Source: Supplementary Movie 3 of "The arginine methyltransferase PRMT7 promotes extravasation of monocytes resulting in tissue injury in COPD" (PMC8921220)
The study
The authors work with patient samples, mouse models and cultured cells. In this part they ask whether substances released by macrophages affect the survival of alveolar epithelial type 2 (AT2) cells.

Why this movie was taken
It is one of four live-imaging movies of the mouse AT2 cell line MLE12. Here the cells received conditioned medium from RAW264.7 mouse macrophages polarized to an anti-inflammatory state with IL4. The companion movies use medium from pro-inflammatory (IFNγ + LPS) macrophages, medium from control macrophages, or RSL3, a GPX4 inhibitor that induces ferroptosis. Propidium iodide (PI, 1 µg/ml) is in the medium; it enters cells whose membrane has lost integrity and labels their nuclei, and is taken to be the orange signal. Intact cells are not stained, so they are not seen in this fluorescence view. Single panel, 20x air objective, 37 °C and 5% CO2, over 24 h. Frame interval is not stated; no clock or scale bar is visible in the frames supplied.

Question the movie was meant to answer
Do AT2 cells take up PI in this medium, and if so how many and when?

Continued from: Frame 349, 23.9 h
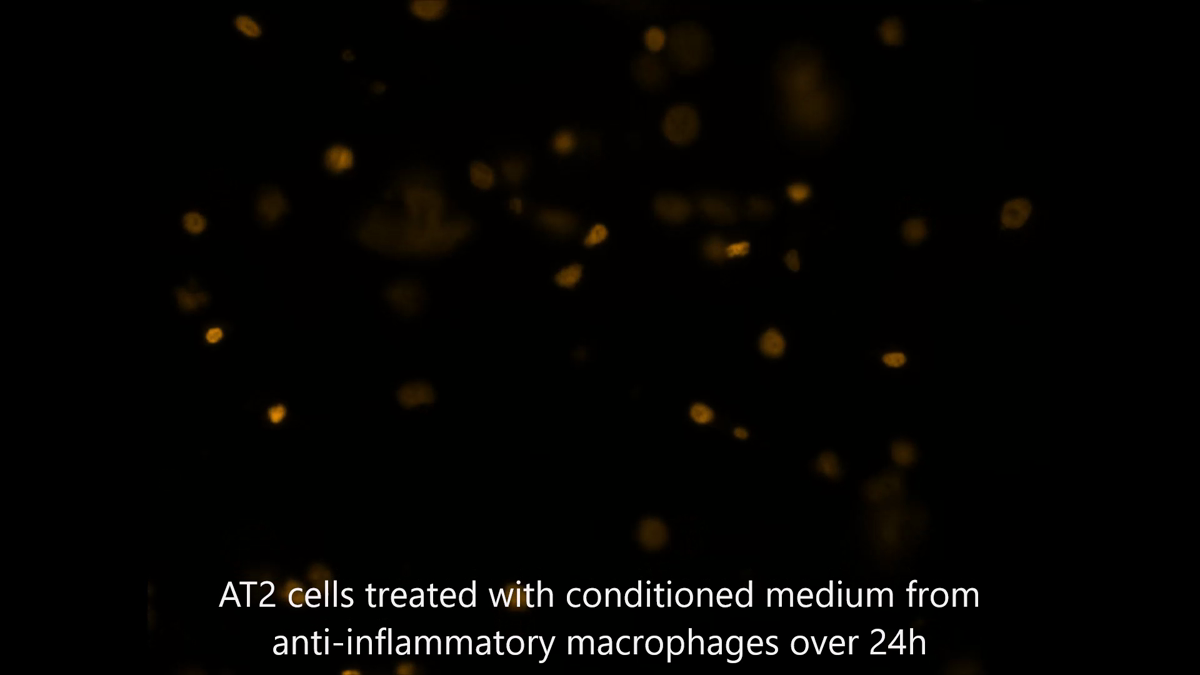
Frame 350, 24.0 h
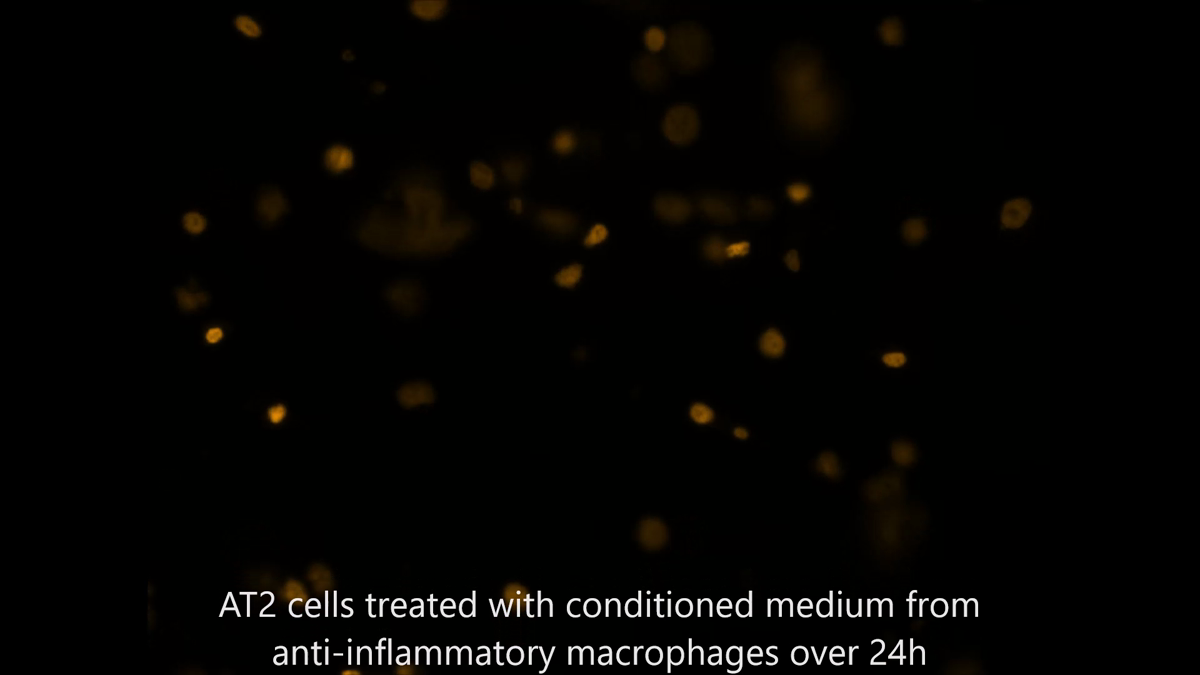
No further AT2 cell visibly loses its membrane barrier here: every propidium iodide-positive nucleus, including the cell that lysed just before, the linked pair and the loosely held corpses, keeps its position, shape and brightness, and the faint mid-field spot neither fills with dye nor fades. The stained nuclei that show more clearly near the bottom are only uncovered as the caption slides down, so they are not new deaths.

This is the same image held on screen, so it says nothing about whether dying has stopped. What the movie supports is unchanged: in the IL4-macrophage medium, AT2 cells lyse late, singly and in scattered places, often after a slow leak. The control-medium movie holds as many stained bodies at the matching point, which suggests that this background level of dying does not depend on IL4 polarization. One field per condition cannot exclude a small effect, and the death route and the fraction killed stay open without caspase or lipid-peroxidation reporters and a total cell count.

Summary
AT2-like MLE12 cells received only the secreted products of IL4-polarized macrophages. Propidium iodide (PI) is excluded by intact membranes and brightens on nucleic acid after the membrane fails, so it reports the end of dying and not its cause. At 0.0 h there were only a few stained corpses, probably background death. Up to about 6.4 h no cell was caught admitting dye in full, and most change was old remains moving. Dye entry was first followed between about 6.4 and 9.4 h (three cells), with two or three more by 12.5 h. Deaths then rose to about six in three hours by 15.6 h and roughly two to three per hour for most of the time after. Dying did not stop at the last annotated frame: in the four further images that close the file, at least six more cells light up, several after a faint stage. Cells died singly and in scattered places. Many showed faint staining before flooding abruptly, and many stained nuclei later widened and dimmed. Loosened corpses drifted, so stained bodies are an imperfect tally.

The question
Yes, some AT2 cells take up PI in this medium. I followed roughly 30 to 35 convincing deaths up to 24.0 h, nearly all after 6.4 h and most after 12 h. The number is approximate because corpses move, leave focus or hide behind the caption. The file holds 121 different images, each shown three times, so if they span 24 h evenly they are about 12 minutes apart, and the 0.0 h label falls about 1.4 h into the file. No fraction can be given, since unstained cells are invisible.

The companion movies put this in context, counted the same way above the caption, one field each. Control-macrophage medium follows nearly the same course: 1 stained body at 6.4 h, 6 at 12.5 h and 39 at 23.9 h, against 5, 7 and 39 here. Pro-inflammatory medium reaches 13, 63 and 73, and RSL3 reaches 36, 92 and 105. The IL4-macrophage products therefore show no sign of raising or lowering AT2 lysis relative to control medium, whereas the other two treatments kill earlier and in larger numbers. Without replicates or total cell numbers, a small effect cannot be excluded.

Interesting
Two-step permeabilization: about three-quarters of the abrupt onsets were preceded by very weak staining at the site, often rising slowly for one to two hours, and then filled mostly within one image interval, about 12 minutes. Small pores or limited membrane damage may precede rupture. The same sequence is common in the control, pro-inflammatory and RSL3 movies, so it does not identify the death route, and weak focus or a neighbour's glow could mimic some faint stages. In ferroptotic macrophages and fibroblasts, loss of NINJ1 delays PI entry itself and not only final rupture [PMC10987646], and NINJ1 also acts in post-apoptotic lysis [PMC9754625]. Imaging dyes of different sizes with LDH release, and blocking NINJ1, would test it.

Nuclear expansion after lysis: the ring-like nucleus of 17.6 h spreads to about five times its area by 24 h while its total dye signal stays roughly constant, so dye is redistributed and not lost. The larger of the linked nuclei barely widens over the last four hours, so this is not a focus drift of the whole field. Chromatin may loosen, but a single corpse lifting out of focus would look similar; z-stacks with a histone-tagged reporter would separate these.

Fragmented nuclei without a spreading wave: some dying cells had nuclei in pieces, and deaths did not propagate to neighbours. Ferroptotic waves are known from cystine-deprived cultures, but ordered spread was absent after GPX4 inhibition in some cell lines [PMC11639682], so the lack of a wave does not exclude ferroptosis. Late apoptosis is plausible for some cells, with low confidence. Caspase-3/7 and lipid-peroxidation reporters, with zVAD or ferrostatin-1, would test this.

